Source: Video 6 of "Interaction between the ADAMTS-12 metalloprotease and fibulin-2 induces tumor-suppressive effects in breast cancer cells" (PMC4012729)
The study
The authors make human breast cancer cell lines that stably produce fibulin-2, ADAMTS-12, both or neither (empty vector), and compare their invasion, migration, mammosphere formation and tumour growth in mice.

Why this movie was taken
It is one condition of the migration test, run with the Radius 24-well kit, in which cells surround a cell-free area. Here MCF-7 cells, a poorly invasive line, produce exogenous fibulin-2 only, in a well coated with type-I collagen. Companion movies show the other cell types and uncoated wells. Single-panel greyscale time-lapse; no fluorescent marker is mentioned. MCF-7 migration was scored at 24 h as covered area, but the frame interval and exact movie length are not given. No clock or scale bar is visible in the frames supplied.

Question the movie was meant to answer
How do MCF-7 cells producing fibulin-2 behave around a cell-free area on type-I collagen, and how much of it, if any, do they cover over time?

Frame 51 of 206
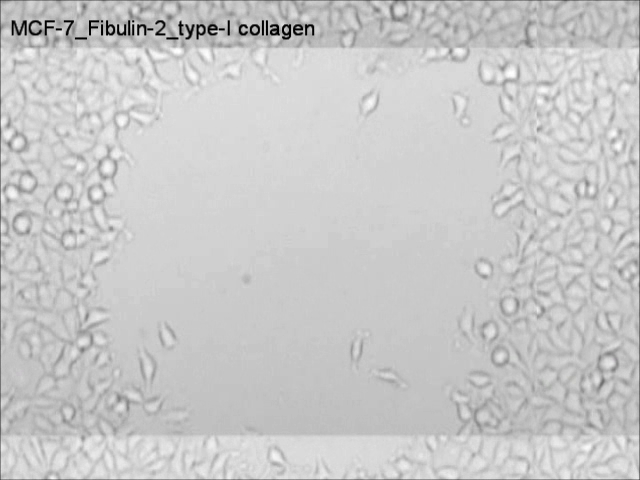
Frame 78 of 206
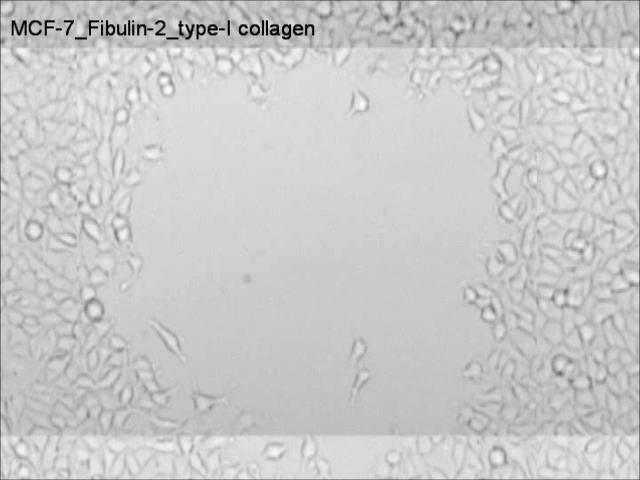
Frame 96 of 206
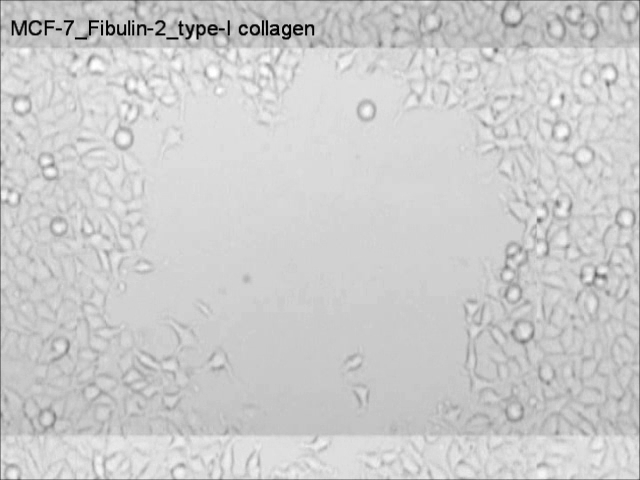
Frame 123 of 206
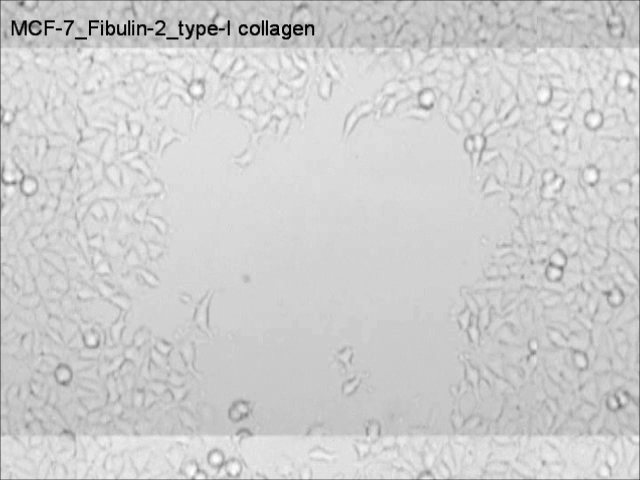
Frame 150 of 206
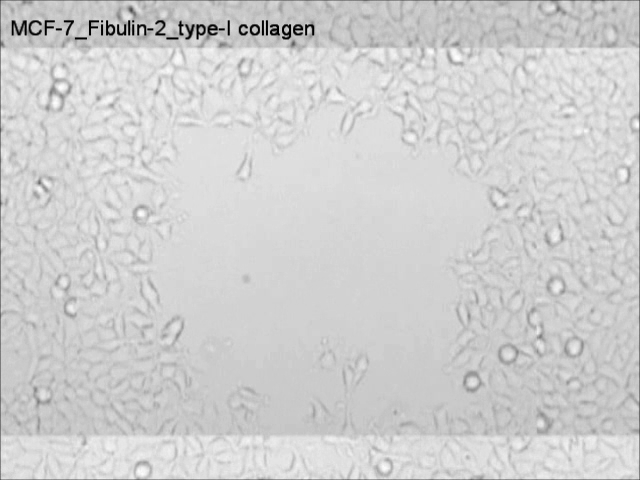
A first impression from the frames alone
Rounding and division at the rim coincide with a local pull-back, and the edge recovers as daughters respread. Seen: a mid-right rim cell forms a doublet by frame 88, and a short stack of round cells lines the rim at frames 94-96. The edge around and just above it draws back about a cell width, then regains ground after the round cells flatten. The left flank earlier gained more after its daughters flattened than while they were round. Known: mitotic entry takes apart many focal adhesions. Inference: mitosis in leader cells briefly removes traction, so division would cost the front advance in the short term while adding cells. Counterexamples exist: the left flank at 78-96 and the right rim at 177-204 advance while cells divide. A rounding cell also vacates area, which by itself makes the edge look further back.

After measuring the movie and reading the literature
Dividing edge cells coincide with slower local advance
Where cells at the front of a spreading breast-cancer sheet round up to divide, the nearby edge on average advances less for a while and sometimes slips back, but compact cells that were not seen to divide show the same slowing, so division itself is not shown to be the cause.

A front of MCF-7 cells must hold the collagen to advance, and a cell about to divide lets go. The first reader saw the mid-right rim draw back while cells rounded and divided, and proposed that division briefly costs the front traction.

The key test went against that proposal. Around 30 filmstrip-verified rim mitoses in five movies the edge advanced less than at matched rim sites: free area was 125-136 px2 higher within 25 px and 146-187 px2 higher at 25-45 px, with no earlier trend and nothing at 45-65 px. Yet 20 compact rim or isolated cells not verified to divide showed an equal deficit at 25-45 px. Only within 25 px, largely the rounding cell's own territory, was the effect confined to verified divisions, and the two groups were not compared directly. Outright loss of ground was the minority outcome (11 of 30 at 25-45 px), four events on uncoated plastic went the other way, and later catch-up in that ring was not significant.

The pull-back itself is there. Between frames 79 and 102 the rim at y 180-240 moved back 14-20 px, about a cell width, with no matching image drift. The cellular reading needs correcting: the frame-88 doublet is two neighbours that rounded separately (84 and 87); a third followed, and the first two divided in turn at 94 and 96. Spread neighbours above also slid back by eye, and the cleared area, about 1450 px2 against 320 px2 per cell, is more than three shrinking cells easily give. But the uppermost band may have begun to move at 79-81, before any of the three was fully round; the site was already a notch at 42-55; and y 200-240 did not close until after about 132, well after the daughters spread. Retreats this large fill 4.5% of edge windows in this film. The left-flank comparison was not confirmed.

The simplest reading, inferred, is that a rounding cell withdraws and vacates its own ground, over normal edge fluctuation. Traction loss passed to neighbours is untested: it needs force or adhesion imaging and the cell's own outline removed.

Adhesion loss before division is established (PMC6122981; PMC9106588, abstract). The source paper plots only 24 h coverage, and nine searches found no edge-speed record aligned to rim mitoses. What is left is a modest local slowing in MCF-7 sheets, not a demonstrated mechanism.

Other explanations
1. Mitotic entry removes leader traction, so neighbours lag or recoil (about 20%). For: local, timed slowing with no earlier trend; neighbours slide back in the index event; adhesion loss before mitosis is published. Against: non-verified compact cells give the same 25-45 px deficit; 4 uncoated events go the other way; 18 of 50 candidate events are not positive; the highest band may start before full rounding. Untested: force and adhesion.
2. Spontaneous fluctuation coinciding with rounding, or selection of compact cells exposed by a slow or retracting edge (about 19%). For: equal effect at non-verified cells; similar retreats fill 4.5% of windows; notch present at 42-55. Against: verified mitoses as a group differ from sites matched for frame and distance.
3. Drift, stitching or repeated frames (about 1%). Debris stable, duplicates removed; the seam clips only cells behind the rim.

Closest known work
Nearest opened paper: PMC6122981 (passages). Adhesion area falls in G2 and adhesions come apart before cells retract, round and divide. Same: loss of hold and withdrawal around division. Differs: adhesion complexes in HeLa and U2OS cells; no advancing front. Left as new: only a measured local slowing of a free edge around rim mitoses in MCF-7 sheets, not shown to be division-specific.
PMC6131553 (opened, passages): keratinocyte sheets, migration and division phases; cites a non-dividing migrating front in mouse wounds. Passages read do not measure a pause at a rim mitosis.
PMC9106588 (abstract only): CDK1-cyclin B1 drives kindlin loss and focal-adhesion disassembly at mitotic entry. Same single-cell mechanism; no sheet edge.
PMC6110746 (abstract only): followers select leader cells through force transmission; not about division.
Nine searches returned no abstract reporting edge speed aligned to rim mitoses; this covers open papers only and is not proof of absence.

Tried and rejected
A fixed-contrast ring detector found almost nothing in the other, differently focused movies, so per-movie templates were built. Disc averages including the cell itself were inconclusive (50 events, p=0.06). Events were picked by eye from single-cell thumbnails; filmstrips showed that many were isolated or not seen to divide, giving 30 verified and 20 not. One reader set the labels after the pooled analysis, from strips that also show the nearby edge. Verified and unverified groups were not tested directly against each other. About ten comparisons per analysis were uncorrected; matched points may be correlated, so permutation p values are optimistic.
Results against the reading: 25-45 px Wilcoxon 0.027 and 0.060 with two control draws; rebound there not significant (p 0.21-0.44; within 25 px p 0.03-0.04); net difference after 12-16 images not significant at 25-45 px and weak within 25 px (permutation p 0.06-0.10); uncoated movie negative; frame-82 main event negative (-117); equal effect at non-verified cells. Without the index event the 25-45 px mean is 179 px2, Wilcoxon p=0.043.

